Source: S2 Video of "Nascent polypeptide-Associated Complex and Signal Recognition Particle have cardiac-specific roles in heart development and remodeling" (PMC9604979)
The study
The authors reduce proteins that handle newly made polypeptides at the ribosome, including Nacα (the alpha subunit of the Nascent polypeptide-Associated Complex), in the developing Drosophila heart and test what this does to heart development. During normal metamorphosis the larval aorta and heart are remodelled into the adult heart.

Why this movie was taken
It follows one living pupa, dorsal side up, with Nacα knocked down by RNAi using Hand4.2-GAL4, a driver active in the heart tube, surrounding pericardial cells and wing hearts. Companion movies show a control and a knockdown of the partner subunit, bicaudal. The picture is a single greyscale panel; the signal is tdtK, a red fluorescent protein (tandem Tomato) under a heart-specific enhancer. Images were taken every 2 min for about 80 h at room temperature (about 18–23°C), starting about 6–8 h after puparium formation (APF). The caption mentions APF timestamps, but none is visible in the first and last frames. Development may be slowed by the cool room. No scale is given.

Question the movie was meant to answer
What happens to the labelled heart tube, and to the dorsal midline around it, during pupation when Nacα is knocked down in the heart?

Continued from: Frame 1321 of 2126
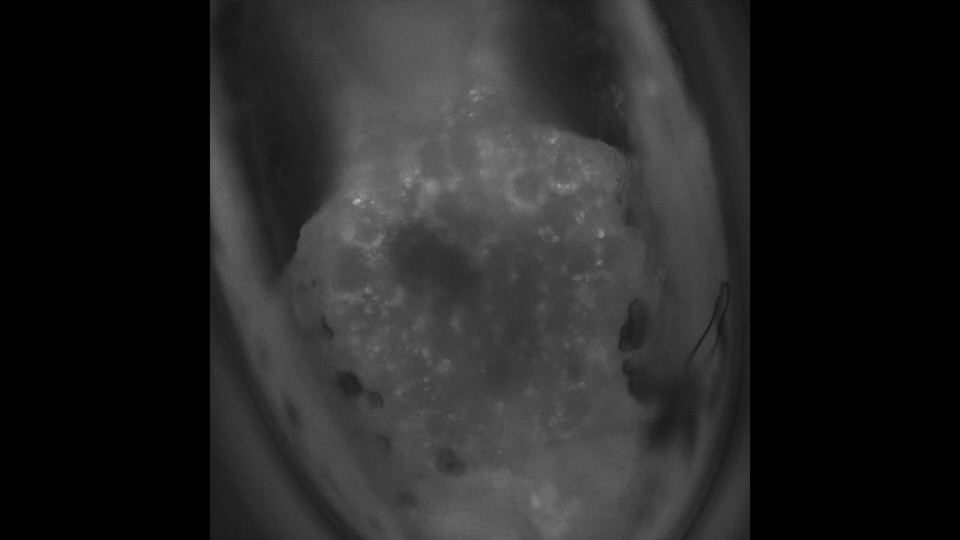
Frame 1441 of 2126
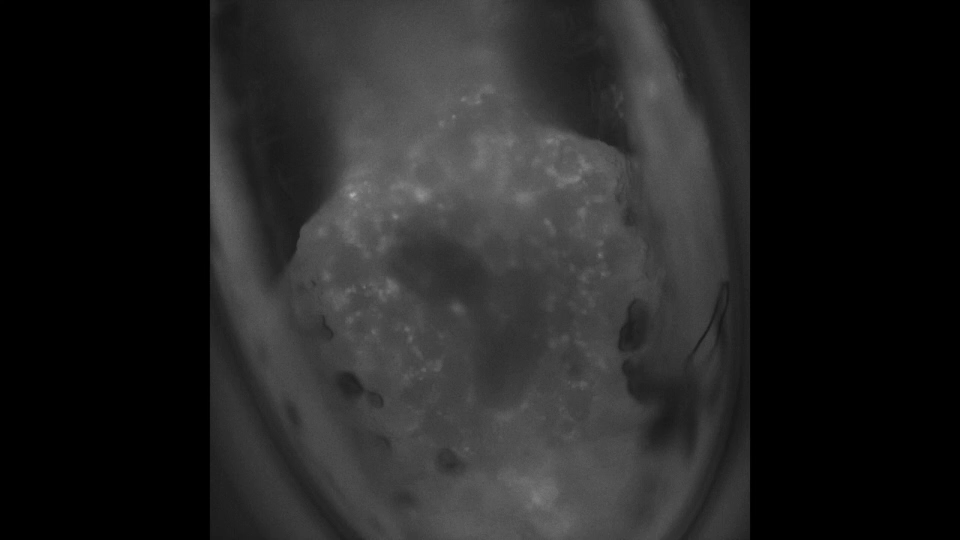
The loose bodies are now confined more to the flanks, leaving a larger dark zone along the abdominal midline where an adult heart tube should be. Over about 4 h (54-56 h APF by label early on, about 58-60 h now by extrapolation), small bright bodies thin out behind the dark oval, and a second dark area there gains definition until the two form one bent shape. A gut loop containing the yellow body, shifting or becoming less covered, would fit; so would fat body moving aside.

Elsewhere mixing looks slower. A beaded chain on one flank and a single bright point beside the dark zone stay nearly in place for hours, as if lodged between the larger dim units, while the anterior ring loosens late. The group toward the thorax spreads into an oblique dotted line, but it follows the edge of the mottled tissue, so bodies gathered at a boundary fit better than tdtK-marked aorta.

No paired walls cross the clearer midline, so obscuring bodies explain their absence less well. In the control, bright tissue only begins to reassemble at the front of the abdominal midline around 58-60 h by its label, so the absence is just becoming informative. A dim or deep tube remains possible.

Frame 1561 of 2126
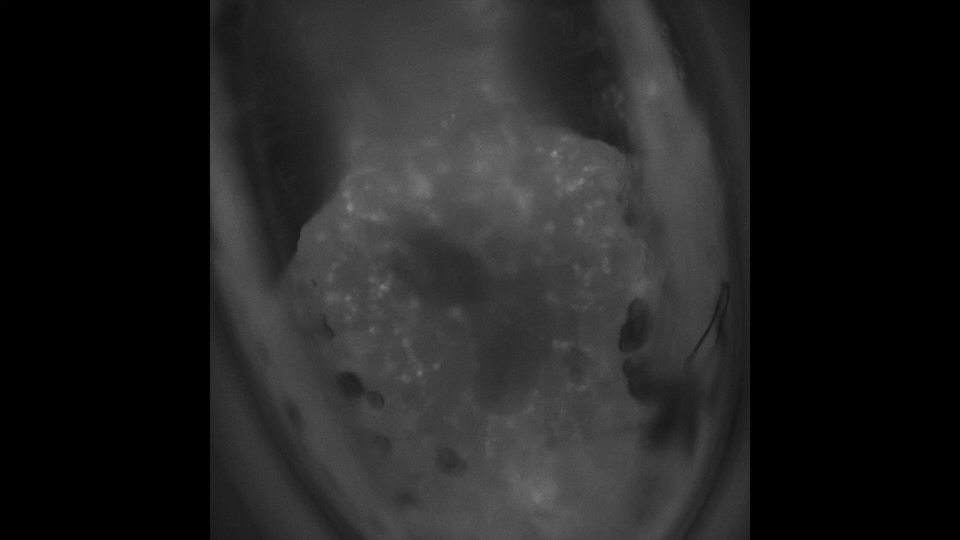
The abdomen has largely settled: over about 4 h (58-60 h APF by label early on, about 62-64 h now by extrapolation), its contents shift only locally and no heart tube forms. The bent dark region keeps its two lobes and outline, as expected if it is gut with the yellow body rather than a chance gap between loose cells.

Small bright bodies on the flanks still regroup over short distances. One anterior ring opens into short streaks, while an arc builds along the opposite anterior flank. The posterior flank chain stays near its site but is reshaped, so these bodies are probably confined between larval fat body cells rather than fixed to them.

The oblique dotted line toward the thorax breaks up within about 2 h, further weakening any reading of it as aorta. A few blurred points remain near the thoracic midline, and tdtK-positive remnants there cannot be excluded. At the matching stage the control has begun to show two bright walls at the front of its abdomen, and none appear here. This makes heart loss the better reading, without proving how it happened.

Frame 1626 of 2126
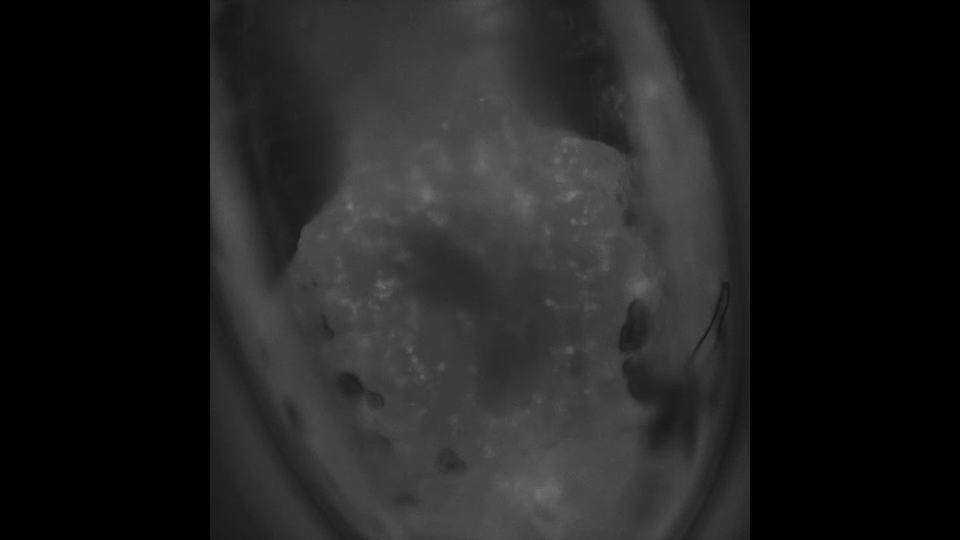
The abdomen stays settled over these roughly 2 h (label 62-64 h APF for most of the interval), with only local reshuffling and no sign of a heart tube forming. Small bright bodies keep shifting over short distances. The arc on one anterior flank thins to little more than one persistent point, while the chain on the same flank, farther back, re-forms as a short line near its old site. This still fits hemocytes or debris confined between larval fat body cells, nudged by hemolymph or small body-wall movements.

The bent dark region holds its place, but its outline softens. Part of this is the dimming of the whole view; slight movement of gut or overlying tissue could add to it.

The few points near the thoracic midline become fainter without joining into a line, giving no new support for surviving aorta. The continued lack of paired tdtK-marked walls keeps heart loss favoured, but adds no evidence about how the cells were lost.

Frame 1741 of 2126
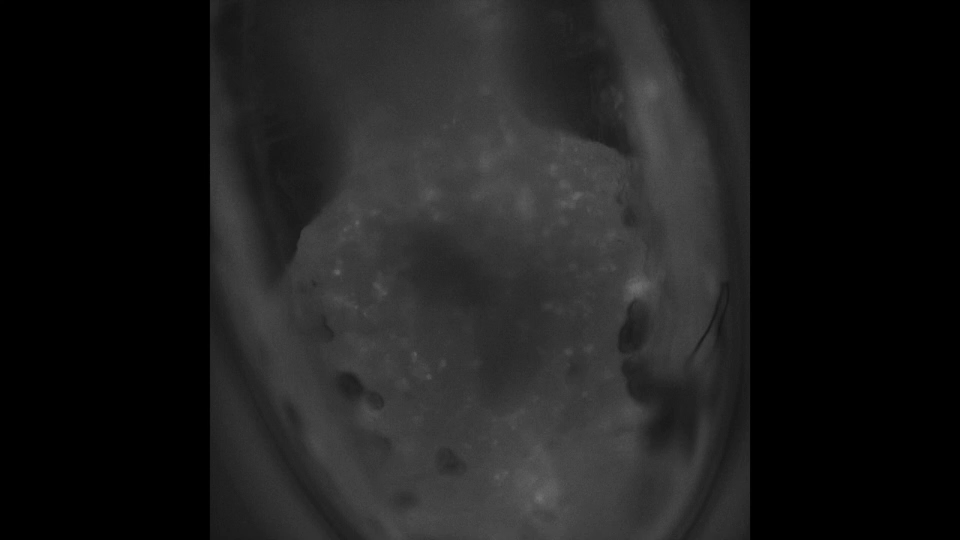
The abdomen stays settled over almost 4 h (label 66-68 h APF late in the interval), and no heart tube appears as the small bright bodies gradually lose prominence. They still regroup locally: the cluster on one flank and the chain behind it keep their sites but thin out, while a separate bright point sharpens near the cluster late on. This fits continued confinement between larval fat body cells.

The whole view dims, yet a fixed bright patch beside the flank spots stays distinct as the bodies fade, so dimming may not be the whole cause. The bodies could be sinking deeper or being cleared, or maturing adult epidermis and cuticle could be veiling them; these are guesses. The bent dark region also blurs in place, which favours veiling or focus over gut movement.

Faint points near the thoracic midline remain unconnected. Heart loss stays favoured: at a 66-68 h label the control already has bright, beaded heart walls at the front of its abdomen, among the brightest structures there. Poorer visibility here could hide something faint, but less easily a heart of that brightness.

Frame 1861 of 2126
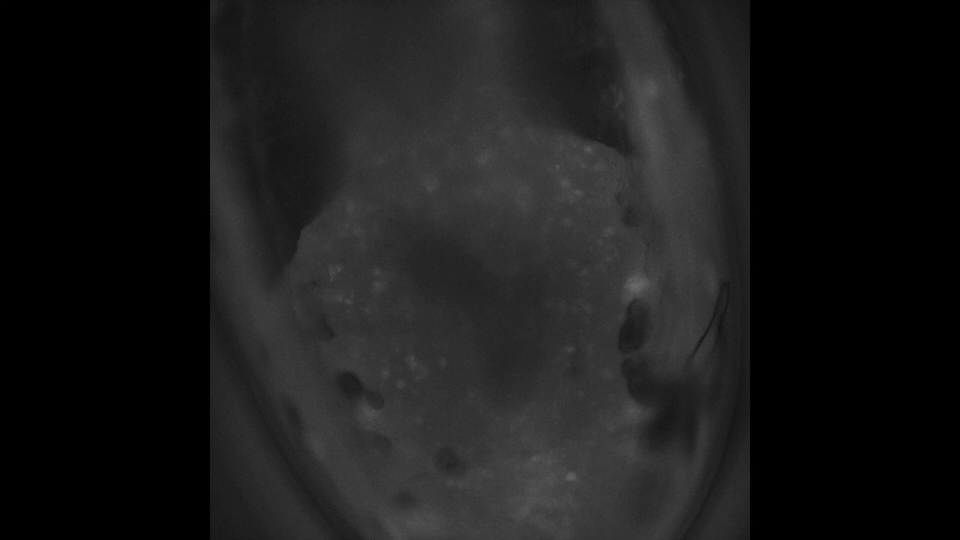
The abdomen keeps its settled layout over these 4 h (label reaches 70-72 h APF), with loose cells still mixing locally and no heart tube appearing. Small bright bodies on one flank sharpen early in the interval, then regroup and dim, while others near the anterior rim stay distinct throughout. This recovery weakens my suggestion that they were being cleared; changing depth or rearrangement between the probable larval fat body cells fits better.

Toward the posterior end, a bright clump holds its place for over 2 h, then breaks into scattered points, as expected of loosely packed cells or debris rather than a fixed piece of tissue. The central dark region keeps its position but loses contrast, consistent with gut being veiled or out of focus.

Along the anterior midline, several rounded pale bodies persist without lining up as paired walls. Heart loss after Nacα knockdown remains favoured, though a dim or hidden tube is still not excluded.

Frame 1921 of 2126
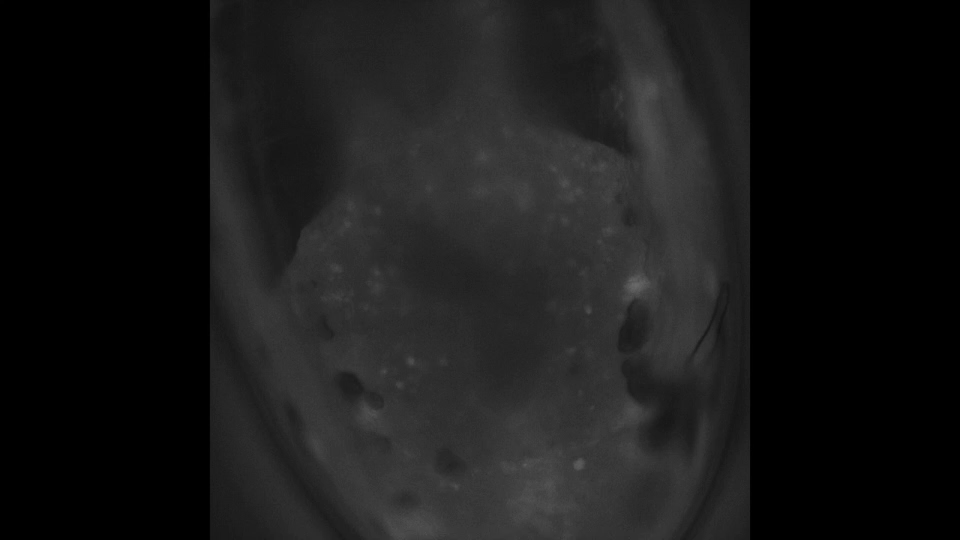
The abdomen stays settled over these 2 h (about 70-72 h APF by extrapolation), with small local rearrangements and still no heart tube. The pale bodies near the anterior midline largely keep their positions, though one beside the midline gradually shrinks to a faint point. Such stability suggests they are held among tissue, but they remain separate and form no paired walls.

On one flank, a loose cluster thins to a few sharp points, consistent with hemocytes or debris shifting between larval fat body cells. Toward the posterior end, the scattered points left by the earlier clump become diffuse, while one nearby body grows rounder and stays near its site. A faint transverse line there becomes clearer, with a few bright bodies along it; it may be a segmental fold or boundary in the maturing adult body wall, where loose bodies gather.

The probable gut region blurs further in place. Heart loss remains favoured, but this interval adds little new evidence.

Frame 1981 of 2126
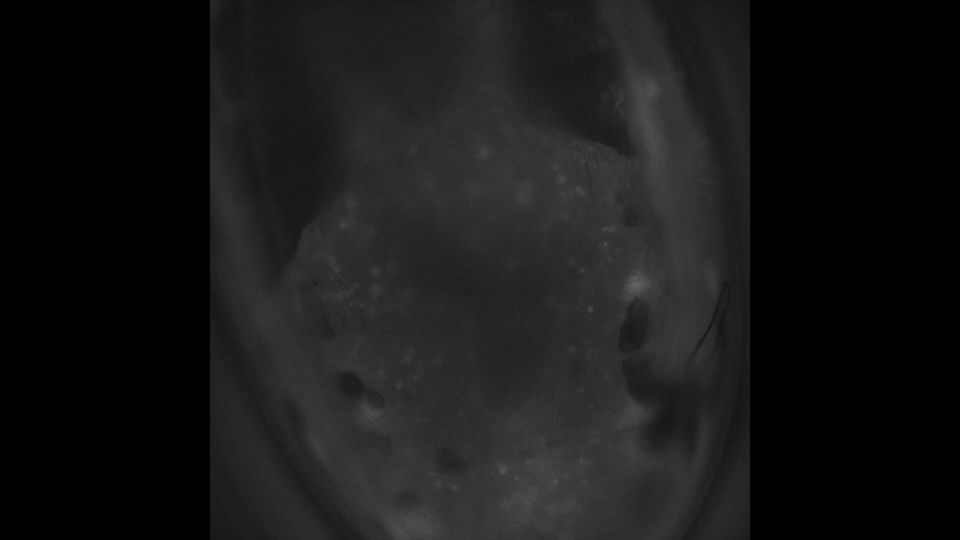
The abdomen stays settled over these 2 h, but its body wall may be entering late adult differentiation. Fine dark lines become distinct at the anterior edge of one flank about halfway through and remain. They could be darkening bristles on the adult cuticle, as expected late in pupal life, or small folds in the wall. The label reads 74-76 h APF through most of the interval, so my 70-72 h extrapolation for the previous frame was probably too early.

Beneath the wall, loose cells or debris keep rearranging. A posterior flank cluster gradually loses its bright points, and the rounded body near the posterior end, in place until about the last 20 min, gives way to scattered points. This argues against that body being fixed tissue.

Pale bodies near the anterior midline persist, one becoming rounder and clearer, yet none join into paired tdtK-marked walls. Heart loss remains favoured, with the same caveat about a dim or hidden tube.

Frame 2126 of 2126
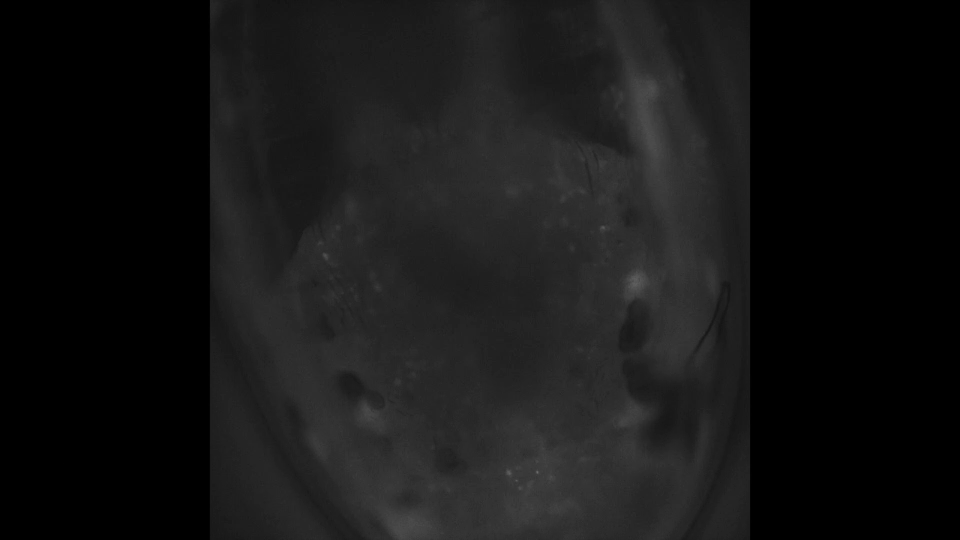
The adult body wall is maturing over these nearly 5 h (label 78-80 h APF late on), while no heart forms beneath it. The fine dark lines on one anterior flank lengthen and sharpen, and similar short, roughly parallel strokes appear on the opposite flank and farther back. This makes pigmenting bristles much likelier than the folds I also considered. Adult epidermal differentiation therefore continues despite heart-targeted Nacα RNAi, arguing against general developmental arrest. It may be slower: the control's bristles darken by its 66-68 h label and become much denser.

The pale bodies near the anterior midline fade over the first few hours, and the dark central region loses its outline, probably veiled by thickening, darkening cuticle, though the whole view also dims. Posterior bright points still regroup, so some loose cells or debris remain mobile.

Across the movie, the larval walls broke up within about half an hour and the probable aorta within little more than an hour of the start, and no paired tdtK-marked walls returned. The control keeps its tube until ecdysis, loses the signal for a time, and by a 74-76 h label has a continuous, chambered heart showing between its bristles. Early heart loss rather than failed late remodelling fits best, but the movie shows neither cell death nor its mechanism.

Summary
The Drosophila heart is a dorsal tube of paired cardiomyocytes. At metamorphosis most of the larval heart chamber dies, while the posterior aorta is reprogrammed into the adult heart [PMC8623483], a task that needs much new protein. Nacα helps handle nascent chains at the ribosome, and here it is depleted in heart cells.

At about 6-8 h APF, two faint tdtK-marked walls and a patch of probable aorta still lay along the midline. The walls broke up into bright points within about 25 min and the aorta patch faded within little more than an hour. Dorsal tissues shifted only some hours later, followed by probable pupal ecdysis with gas displacement and body movement. From 18-20 h, small bright bodies, probably hemocytes or debris, emerged along the flanks, kept moving and partly crossed the midline; later they outlined larger dim units, probably larval fat body cells. A bent dark region, perhaps gut, became clear by about 58-60 h. A single streak near the midline lasted a few hours and never became paired walls. Fine dark lines, probably bristles, appeared around 74-76 h. No heart walls returned.

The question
With Nacα knocked down, the tdtK-marked larval tube is present at the start (frames 1 and 6), loses its walls by about frame 13 and its probable aorta by about frame 37, and is not replaced by a visible adult heart through frame 2126. The early breakup precedes the tissue movements (from about frame 137), so these do not explain it. The control keeps its walls and aorta through this period. After ecdysis the control's walls also become hard to trace, so absence in the middle of the movie (frames 466-1321) is not diagnostic. The control regains paired walls around 58-66 h by label and has a chambered heart by 74-76 h; here the midline shows only a dark region and loose bodies (frames 1561-2126). Early heart loss is the best reading. Premature reporter shutdown is not fully excluded, cell death is not shown, and the hindmost abdomen may lie outside the view after ecdysis.

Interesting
1. The pupa completes ecdysis-like movements and probably pigments its bristles (frames 196, 1981-2126) without a visible heart, though the bristles appear later and sparser than in the control. Body-wall movements may circulate enough hemolymph, with some cost in speed. I am fairly confident that development continues, but unsure about circulation, and one pupa of each kind cannot establish a delay. Tracking injected beads, alongside heart imaging in control and knockdown pupae, would test it.

2. Small bright bodies form arcs and rings around dim units about three times their width (frames 1321-1626). They are probably hemocytes or debris between fat body cells. Similar bodies occur in the control, so most need not be engulfed tdtK from dying heart cells. Hemocyte and fat body markers, spectral separation and a no-tdtK control would show whether any carry heart material.

3. The walls break up hours before ecdysis and long before adult rebuilding (between frames 6 and 37). The loss includes the probable aorta, which should survive. Heart cells may already be compromised from larval stages, or die when ecdysone signalling starts remodelling. Confidence is good on timing and low on cause. Restricting RNAi to chosen stages with temperature-sensitive Gal80, with a caspase reporter and closely timed optical sections, would separate these.

